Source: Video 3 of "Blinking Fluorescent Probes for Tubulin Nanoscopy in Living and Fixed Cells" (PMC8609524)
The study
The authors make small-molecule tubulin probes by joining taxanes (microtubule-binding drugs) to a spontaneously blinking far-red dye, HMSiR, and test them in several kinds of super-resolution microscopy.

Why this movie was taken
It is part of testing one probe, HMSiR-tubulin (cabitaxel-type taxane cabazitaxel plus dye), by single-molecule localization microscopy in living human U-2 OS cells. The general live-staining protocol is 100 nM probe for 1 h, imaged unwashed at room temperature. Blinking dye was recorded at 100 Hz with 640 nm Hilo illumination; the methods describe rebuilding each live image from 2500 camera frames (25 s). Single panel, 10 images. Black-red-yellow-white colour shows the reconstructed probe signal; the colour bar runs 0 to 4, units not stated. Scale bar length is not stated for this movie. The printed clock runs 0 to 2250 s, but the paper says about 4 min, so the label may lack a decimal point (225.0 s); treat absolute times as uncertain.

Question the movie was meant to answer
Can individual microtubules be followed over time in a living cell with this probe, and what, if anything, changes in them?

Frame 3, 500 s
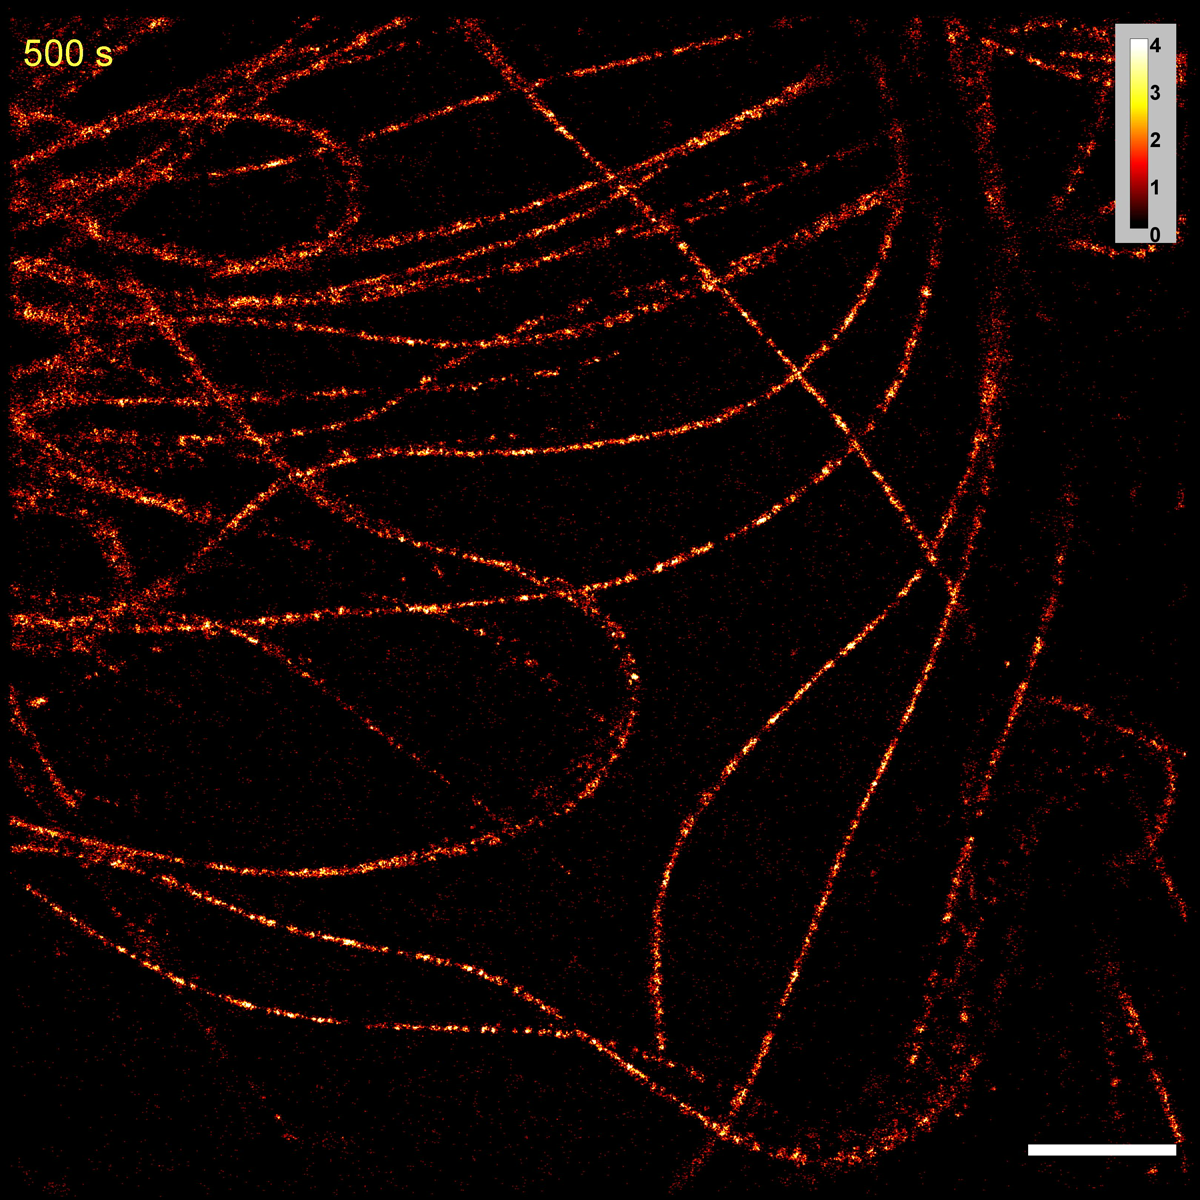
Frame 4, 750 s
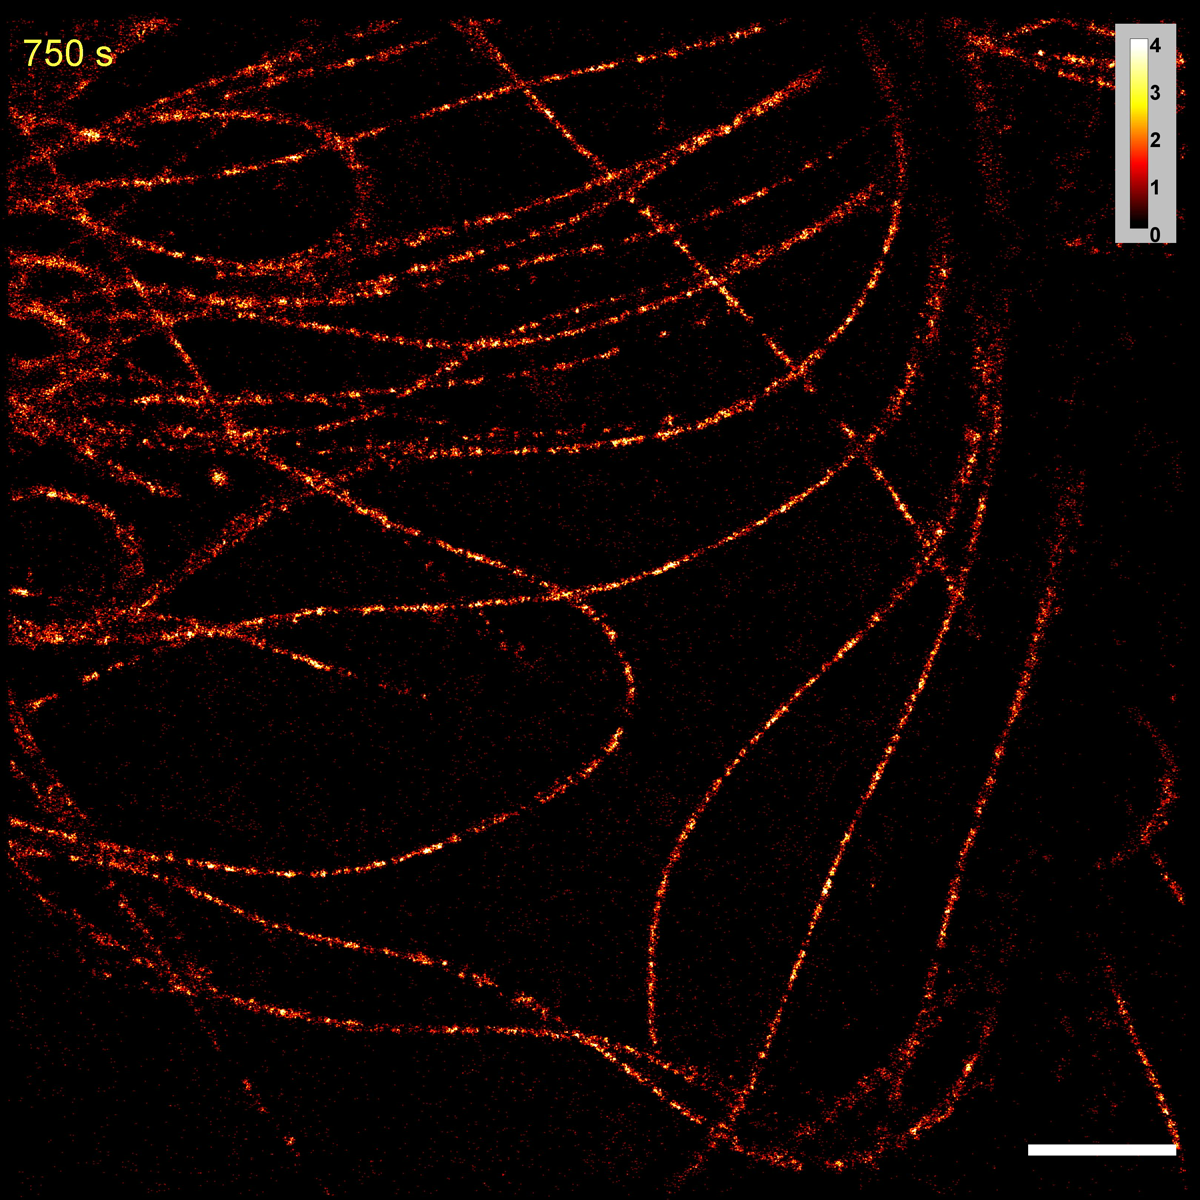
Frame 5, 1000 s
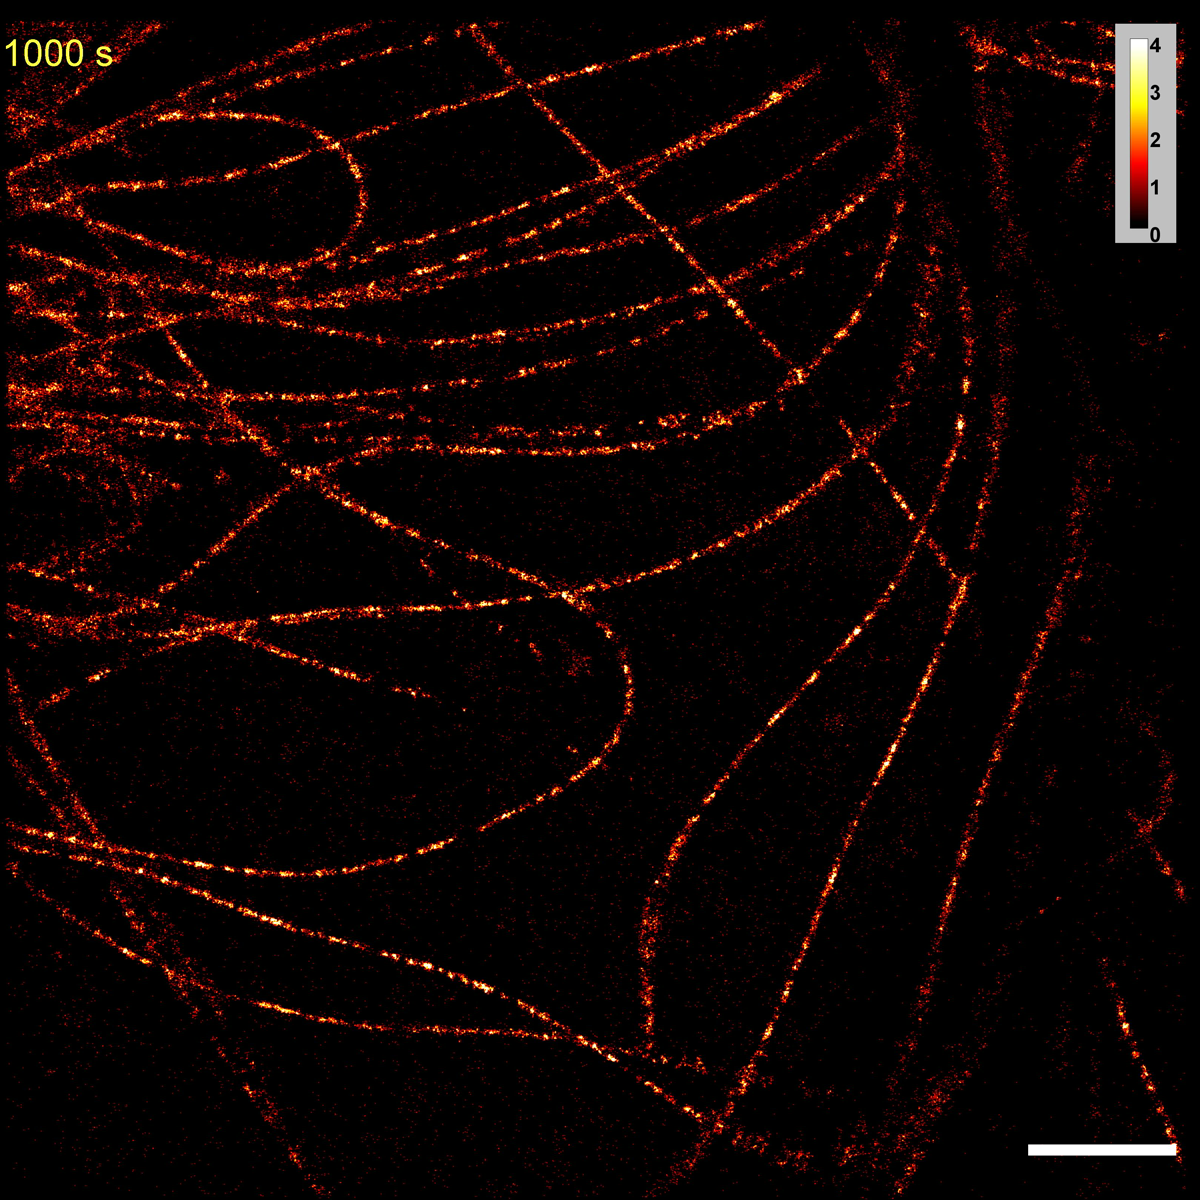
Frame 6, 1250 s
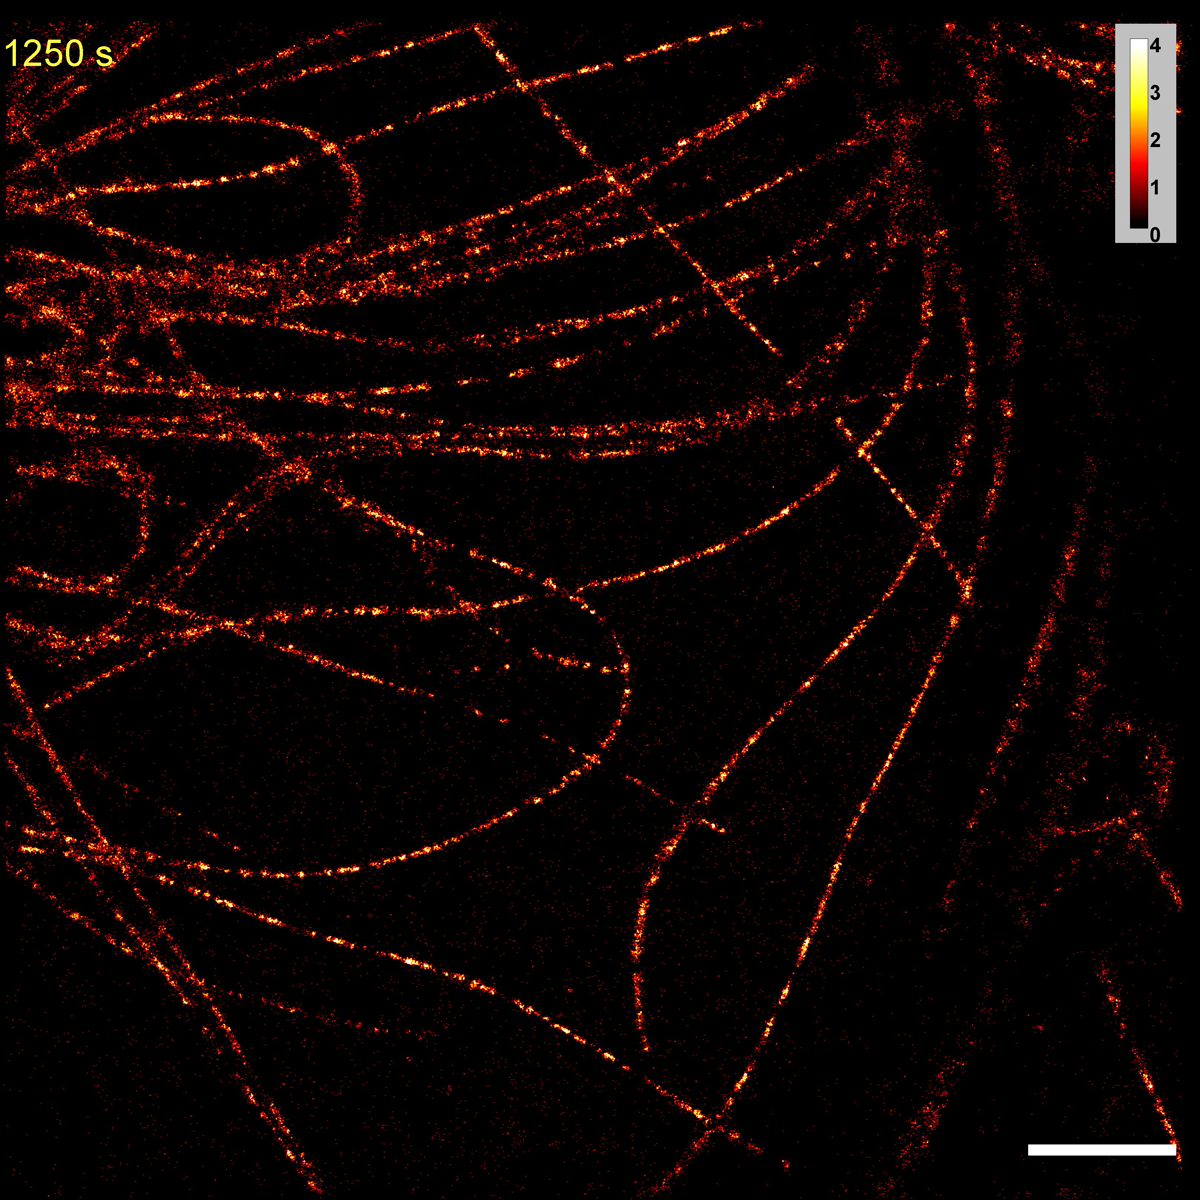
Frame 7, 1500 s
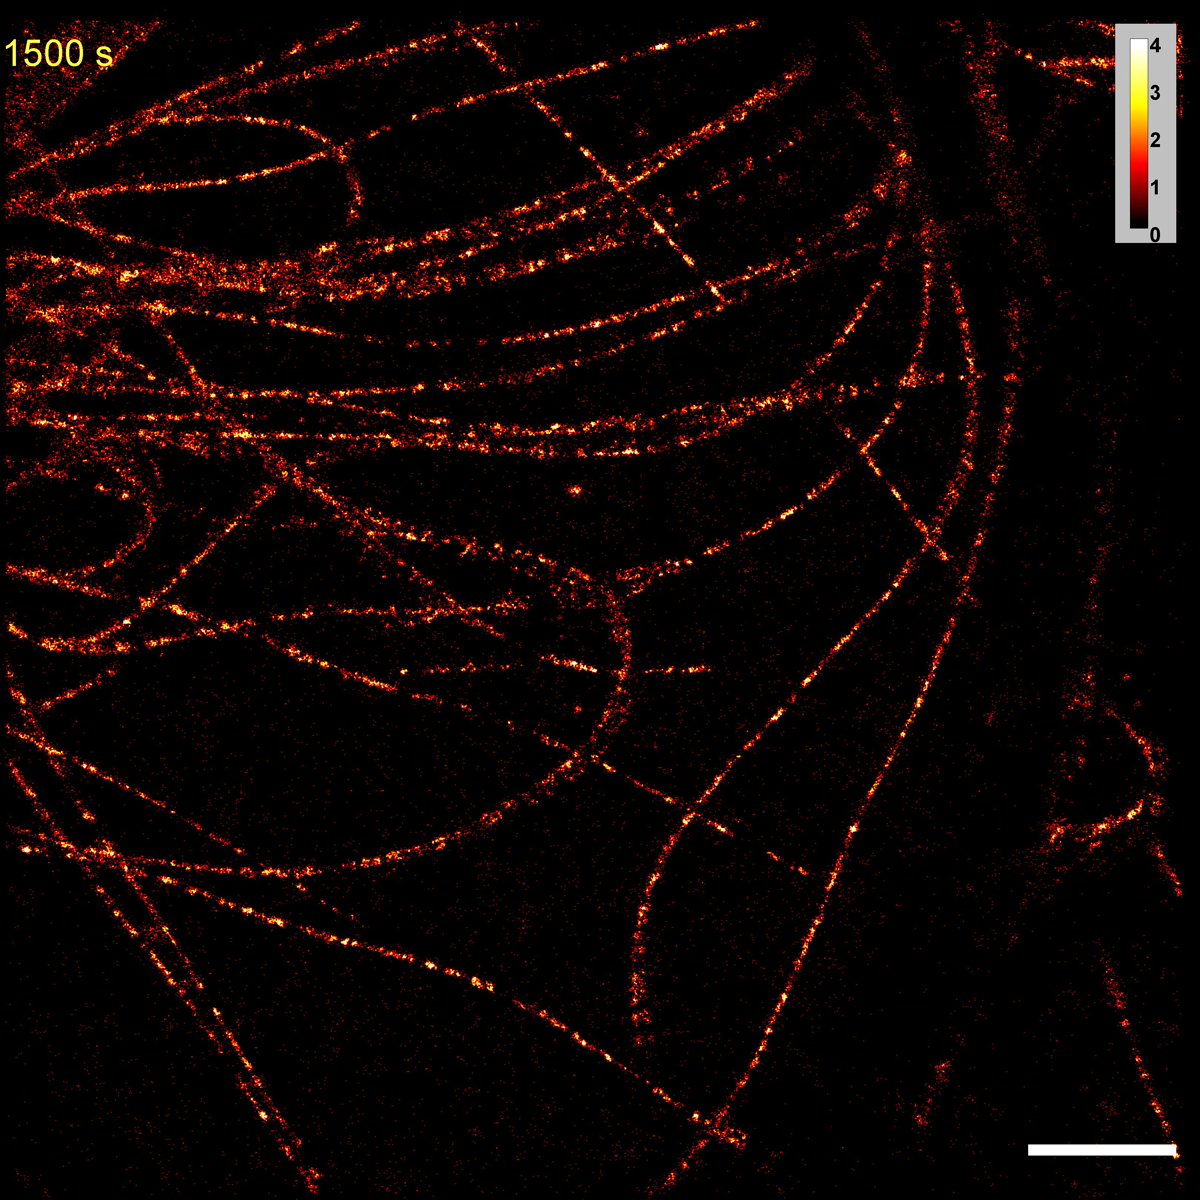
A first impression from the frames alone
Microtubule ends seem to stop at crossings with other microtubules more often than in open space. Seen: several unrelated ends come to rest at or close to a crossing. The long straight filament's far end lies at its contact with a curved filament for much of the movie. Its retreating upper piece pauses at a crossing at 1750 s. The central bundle's extension passes three curved filaments, then ends near the innermost (2000 s) and near the middle one (2250 s). The surviving arm of the outer hairpin ends near its crossing with a long filament from about 1250 s onward. Established: lattice damage and repair at crossover sites can promote rescue in other systems, and taxanes can create stable lattice patches. Inference: crossings may act as pause or rescue sites, perhaps reinforced by crosslinkers or local probe loading. The array is crowded, so chance coincidence is a serious alternative, and some growing ends cross without stopping.

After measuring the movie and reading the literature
Microtubule ends do not favour crossings
Some microtubule ends in this living cell do rest where filaments cross, but across 17 traced ends this happened no more often than at random positions on the same filaments.

The question is whether microtubule ends stop where they meet other microtubules, as they might if crossings carried repaired or taxane-stabilised lattice. The direct test came out against it: 17 ends, 40% near another filament, 46 +/- 8% expected by chance. What cannot be run here is depth imaging, a plus-end marker, or a cell without probe, so cause is untested.

The sightings themselves are mostly genuine. The long straight filament's far end is near another filament in 8 of 10 frames. The filament breaks between frames 3 and 4, and its upper piece draws back and rests at a crossing in frames 7-9. Images are registered to 0.2 px, so this is not drift. The hairpin arm is a poor example: near a filament in 0 of 5 frames.

I compared each end with random positions on its own filament. Cut-off, window and way of locating the end made no difference (p 0.50-0.85). The first reader's own four ends match chance, 57% against 56%. Splitting by behaviour does not rescue the claim: seven shrinking ends, 52% against 49%; four growing ends, 46% against 53%; resting intervals 17 of 35 near, moving 13 of 31. Ends placed at crossings are detected at once, and pinning of 40% of ends would be found four times in five, of 20% only two in five.

Some results lean the other way. The S-shaped arm's end is near a filament in 7 of 10 frames against 31% by chance, p=0.20; the far end, 8 of 10 against 57%, p=0.33. A noisier early mask gave p as low as 0.03. None survives as evidence: the S-arm's end appears to stay put after its faint neighbour fades, and the far end shifts and sits 22-23 px from any filament in frames 7 and 10. Two other movies show no excess, with few ends: 2 of 11 and 1 of 5.

Why it looked convincing is inferred: crossings are so dense that nearly half of all positions lie near one, and memorable cases were picked.

The paper reports only that growth and shrinkage were seen; Figure 3, Fig. S8 and the supplement do not analyse ends. Tubulin incorporation and severing at crossovers are already published, as reviewed in PMC10095862. The idea is sensible; this movie does not support it, and a weak or shrinking-only effect remains possible.

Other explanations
1. Crossings are general pause or rescue sites (about 5-8%). For: sightings above; published tubulin incorporation at crossovers. Against: 17 ends, 40% versus 46%, with a working positive control.

2. Only shrinking ends pause at crossings (about 7%). For: the retreating piece in frames 7-9. Against: tested on 7 shrinking ends, 52% versus 49%, p=0.43; that piece itself, 4 of 6, matches its own random 66%. The subgroup is small, so this is weakly excluded only.

3. Contact or crosslinking holds the far end (about 5%). For: near a filament in 8 of 10 frames. Against: after the break between frames 3 and 4 the tip shifts 33, 33 and 45 px over frames 6-9, and it is 22-23 px from any filament in frames 7 and 10. At most weak and reversible.

4. Ends appear where filaments leave the thin illuminated layer. Plausible at the blurred right edge; untestable without depth data.

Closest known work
PMC10095862 (opened), the nearest: review of katanin. Reports GTP-tubulin patches at crossovers in vitro (citing de Forges 2016), tubulin incorporation at crossovers in PtK2 cells (citing Aumeier 2016) and severing at plant crossovers. Same place; differs in measuring lattice repair and severing, not where ends rest under a taxane probe.

PMC7280784 (opened, passages): CLASP repair; cites that tubulin islands promote rescue, and shows rescue of freshly cut ends in vitro. Not at crossings.

PMC3260198 (abstract only): GTP-analogue islands induce rescues in vitro.

Aumeier 2016, de Forges 2016 and taxane-made rescue sites were not found as open papers. Nothing is left as new, because the pattern is not above chance.

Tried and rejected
The first two filament masks were dropped: noise blobs and spurs from the end's own filament made almost every point look close to a neighbour. In a check the within-20-px fraction ran 0.72-0.76 against 0.65, p=0.03-0.23, in the direction of the claim, while the mean percentile stayed 0.49-0.50; the cleaner centre lines removed it. Weaknesses that remain: ends, axes and the shrinking/growing labels were chosen by eye; the crowded left third was omitted; some spurs persist in bundles in frames 1 and 10; the frame 10 top-bundle trace drifted and was removed in a check without effect.

